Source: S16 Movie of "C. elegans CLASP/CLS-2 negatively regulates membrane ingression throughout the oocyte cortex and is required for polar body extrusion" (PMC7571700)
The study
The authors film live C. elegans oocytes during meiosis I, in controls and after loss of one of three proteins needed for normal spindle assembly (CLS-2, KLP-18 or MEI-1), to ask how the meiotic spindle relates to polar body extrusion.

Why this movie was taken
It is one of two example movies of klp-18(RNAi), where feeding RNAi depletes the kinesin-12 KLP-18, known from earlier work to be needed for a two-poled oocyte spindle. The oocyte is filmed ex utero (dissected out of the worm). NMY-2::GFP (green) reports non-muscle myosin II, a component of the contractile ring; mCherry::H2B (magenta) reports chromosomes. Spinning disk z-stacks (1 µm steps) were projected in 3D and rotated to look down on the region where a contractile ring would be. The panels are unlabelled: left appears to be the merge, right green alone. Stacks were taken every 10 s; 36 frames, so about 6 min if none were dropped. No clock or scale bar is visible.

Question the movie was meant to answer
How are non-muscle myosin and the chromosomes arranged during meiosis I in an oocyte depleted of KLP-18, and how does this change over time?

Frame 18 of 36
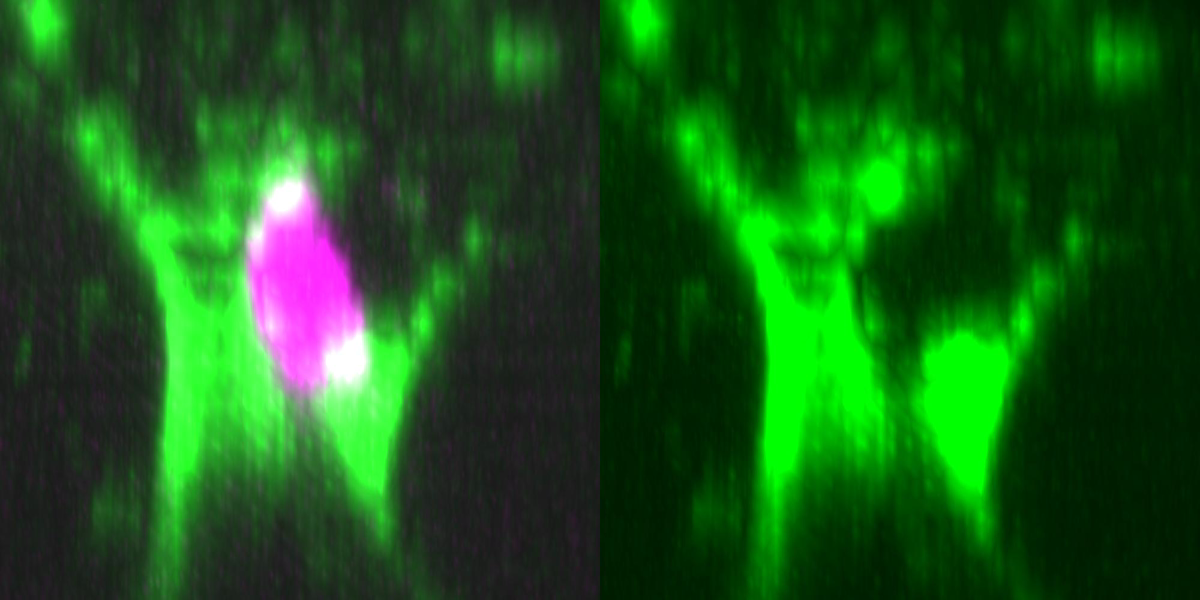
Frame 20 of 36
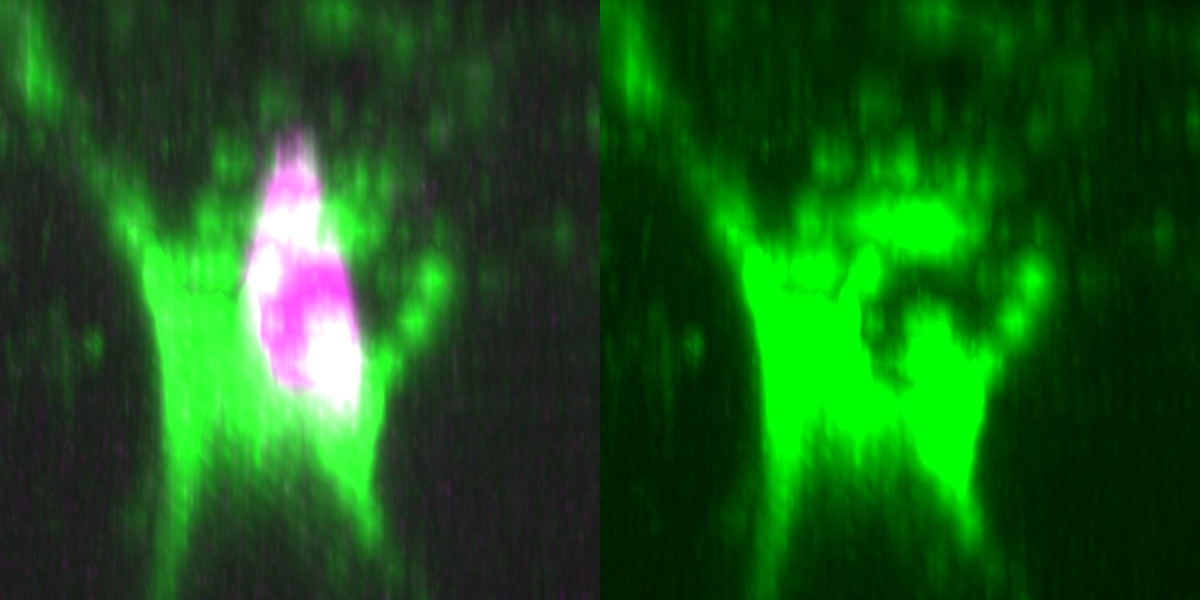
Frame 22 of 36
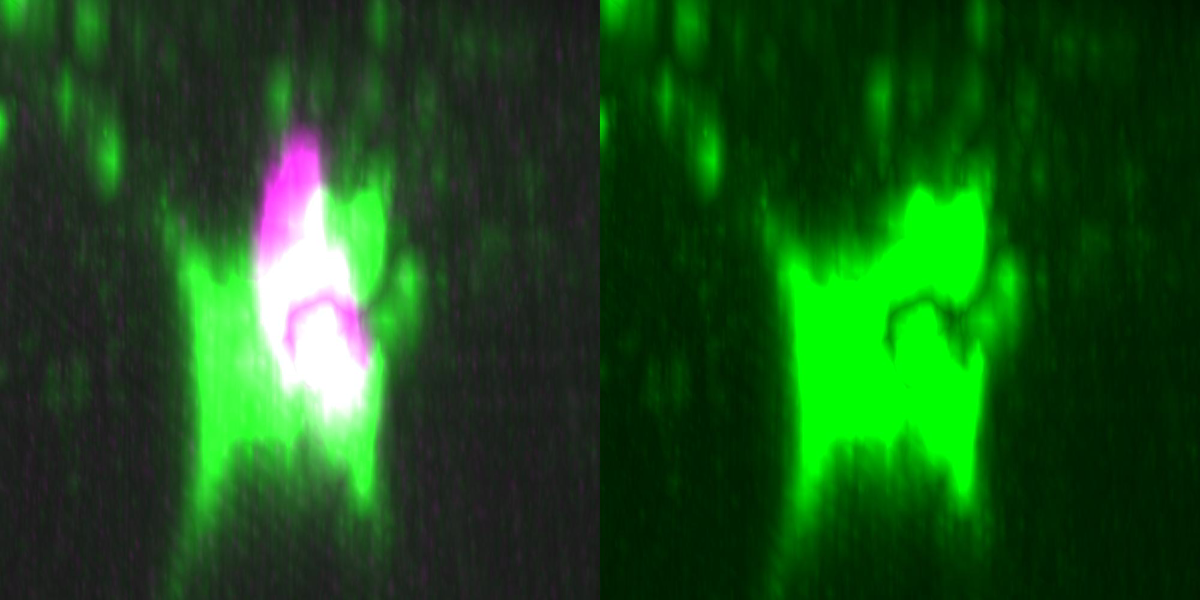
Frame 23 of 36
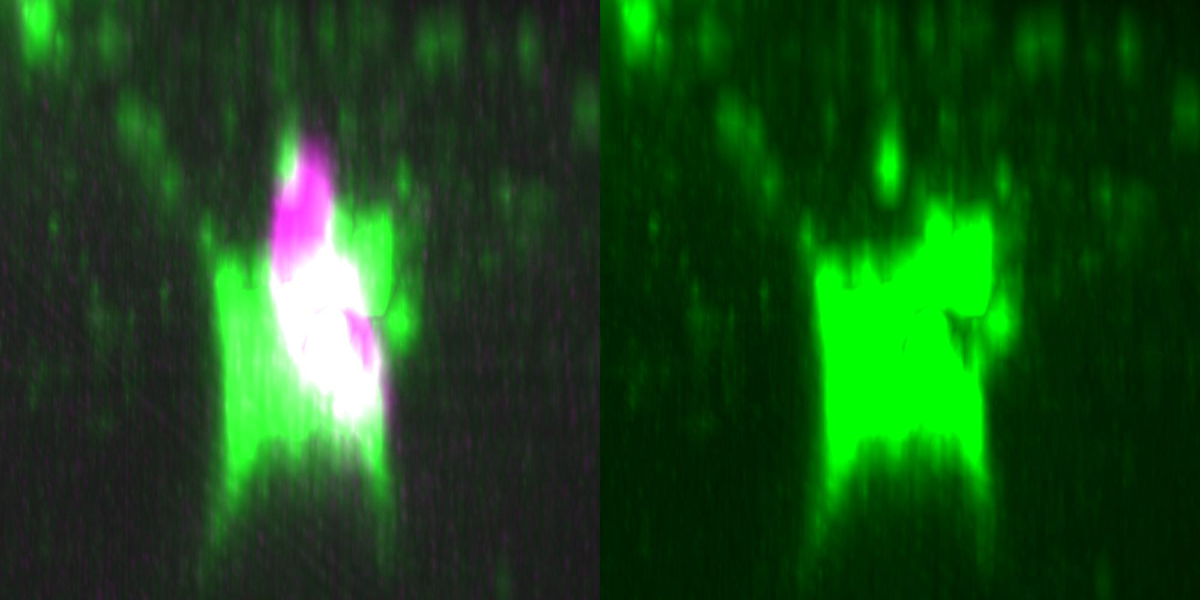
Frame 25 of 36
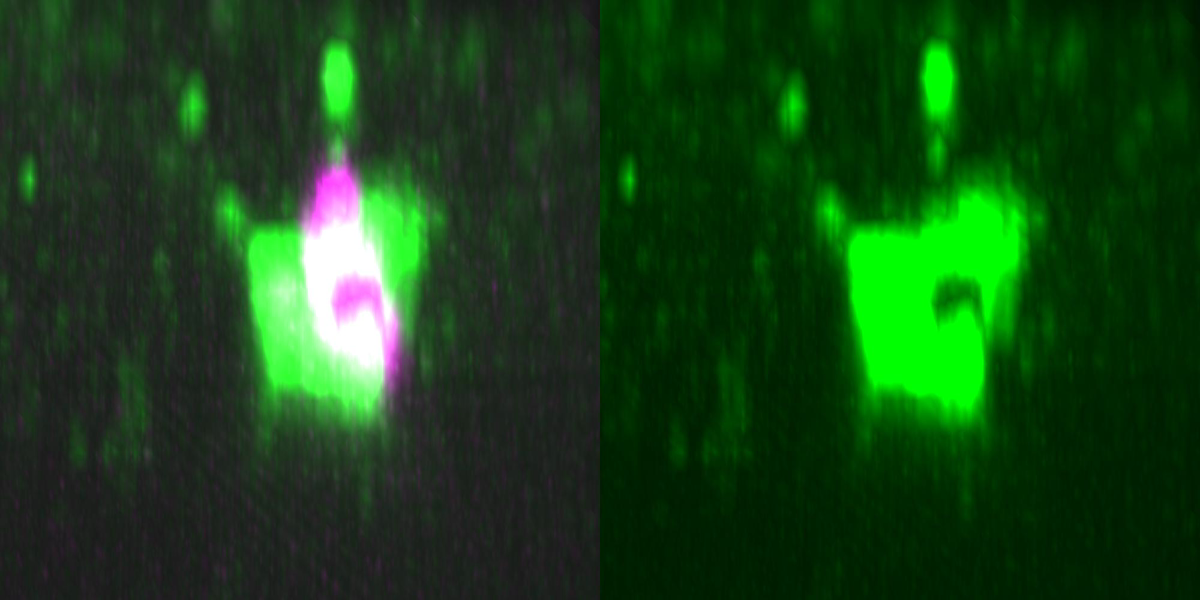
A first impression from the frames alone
The sheet goes from a concave, corner-tethered shape to a convex, rounded one as tethers are lost. Seen: in frames 18-22 the sheet has inward-curving edges between corners continued by a cable, a beaded strand and two trailing legs. These extensions disappear one after another over roughly frames 21-26, and the outline becomes tapered and then a convex oval. Established: a contractile sheet held at discrete anchors tends to have concave free edges, whereas an untethered one rounds up. Inference: assembly may switch from being loaded by the surrounding cortex to contracting by itself, and detachment rather than further myosin loading could trigger final compaction. The notes treat only one cable loss, not the whole sequence.

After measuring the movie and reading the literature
Myosin ring loses cortical strands, then rounds up
In this worm egg the patch of contractile myosin around the chromosomes changes from a cornered shape joined to cortical strands into a smooth oval as the strands fade, but about 70% of its shrinking comes before the last strands go, and similar strands occur in normal eggs.

What is missing comes first: nobody cut a strand, no force was measured, and the cause of strand loss was not tested. My attempt to time cortical myosin loss in this movie failed.

The shape change is real in this one oocyte. In frames 18-22 the myosin is four-cornered, continued by an upper cable, a beaded strand and two legs. The upper strands thin first; the legs last through frame 24 and are near background at frame 25. Solidity rises from 0.59 (frame 18) to 0.97 (frame 33). The middle half of the bottom edge, away from the leg bases, is concave at three thresholds in all of frames 19-24, mixed at 25 and 27, and convex from 28. Concavity is weak on the left edge, which is straight while both legs remain.

The first reader suggested that detachment triggers final compaction. Here 47% of the area is lost over frames 21-24 with the legs on, which is 70% of the loss to frame 36. In the other klp-18(RNAi) oocyte (S15) the opening closes and the body shrinks with strands attached. So the order is against the trigger in 2 of 2 klp-18 oocytes. In 2 of 2 controls (S11, S12), however, late compaction coincides with cable loss and the frames do not order them.

Strands at the ring are ordinary: 5 of 5 oocytes filmed, control, klp-18(RNAi) and mei-1(RNAi). The opening narrows by at least 78% with a strand attached in 4 of 4 other movies; it closes securely in two, because in S12 and S17 the signal fades.

The best reading (about 65%) is that the ring belongs to a cortical myosin network whose strands meet it at corners and disperse late in meiosis I. In the authors' control cortex figure strands seen at -120 s are gone by 0 s in 10 of 10 oocytes, and their later paper says the ring forms within and remains part of the larger network. Applying this dispersal to S16 is inference.

Strand tension may still hold the edge concave, as between adhesions in other cells. S16 fits this; S15 fits poorly, with a flat to slightly convex edge at frame 15 while both legs are strong. Clipping, axial blur and upward movement limit any mechanical claim.

S9 Fig appears to show this very oocyte; Fig 4, S7 and S10 show strands elsewhere. I found no discussion of strands or curvature in the passages read. What remains new is one oocyte's detailed timing.

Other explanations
1. Detachment triggers final compaction (about 12%). For: late compaction coincides with strand loss in 2 of 2 controls (S11, S12; S11 body size there includes cable roots) and the S16 edge reverses then. Against: in 2 of 2 klp-18(RNAi) oocytes most or much of the shrinkage comes first, and S16 loses area more slowly after f25. Not tested: ablation. The alternative in the first reader's wording, myosin loading, cannot be measured because the green is clipped.
2. Strand tension keeps the edge concave and its loss lets it round, without triggering constriction (about 35%; compatible with the best explanation). For: middle-half reversal at f24-28 in S16; concave arcs between anchors are established in adherent cells. Against: in S15 the middle-half edge is flat to slightly convex (+0.04 to +0.08) at f15 with legs of 175 and 134, and convex (+0.09 to +0.17) at f19-21 with strands of up to 70-90; S16 f33-36 is convex with a tail; the S16 left edge straightens with legs on. Other S15 frames, f9-14 and f16-17, are partly concave and depend on threshold, so S15 is weak evidence either way.
3. Optics and display (about 15% for the legs' disappearance). For: deep field dim (row medians 82 to 30 from top to bottom), clipped green, upward move at f24-28. Against: row-420 background 40 at f20-21 and 38 at f25 while legs drop; S15 has strands both above and below. Movement of the whole oocyte is not excluded.
4. Effect of losing KLP-18 (below 5%): strands also in 2 of 2 control movies and in S7 and S14.

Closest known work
Nearest: PMC10569601 (opened, selected passages), same group: the meiosis I ring 'forms within and remains part of a much larger and actively contractile cortical actomyosin network', and control NMY-2 foci persist through most of anaphase B, dissipating near the end. Same architecture and late loss. What is left as new is small: a frame-by-frame order of shrinkage, strand loss and edge reversal in one klp-18(RNAi) oocyte.
PMC7571700 (source; opened, passages and figures listed above): pictures the same course; no outline or strand analysis found.
PMC8391736 (opened): concave actin arcs between adhesions explained by line and surface tension; same physical idea, different cells and external anchors.
PMC10709429 (opened): obstructing ring-directed cortical flow makes ring closure asymmetric in C. elegans embryos; mitosis, no strand detachment.
PMC6063732 (not opened; abstract opening only): ring and cortex dynamics in the first mitotic cytokinesis.

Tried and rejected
Corrected from my first version: (1) the exact one-step edge flip is now a reversal over f24-28, since f25 and f27 depend on threshold; (2) S12 and S17 openings 'closing' is withdrawn, because their signal fades (saturated area falls), so only narrowing is claimed; (3) late compaction coinciding with strand loss in S11 and S12 was omitted and is now counted against me. Also rejected: automatic tether counts (unstable), circularity (set by edge roughness), right-edge sagitta (threshold-dependent), off-assembly cortical signal for timing, background registration to exclude whole-oocyte movement, myosin loading (clipped). Low-threshold apertures in S11 after f17 are gaps between cables, not the ring opening. cls-2, anillin and mKate2 movies were not opened.

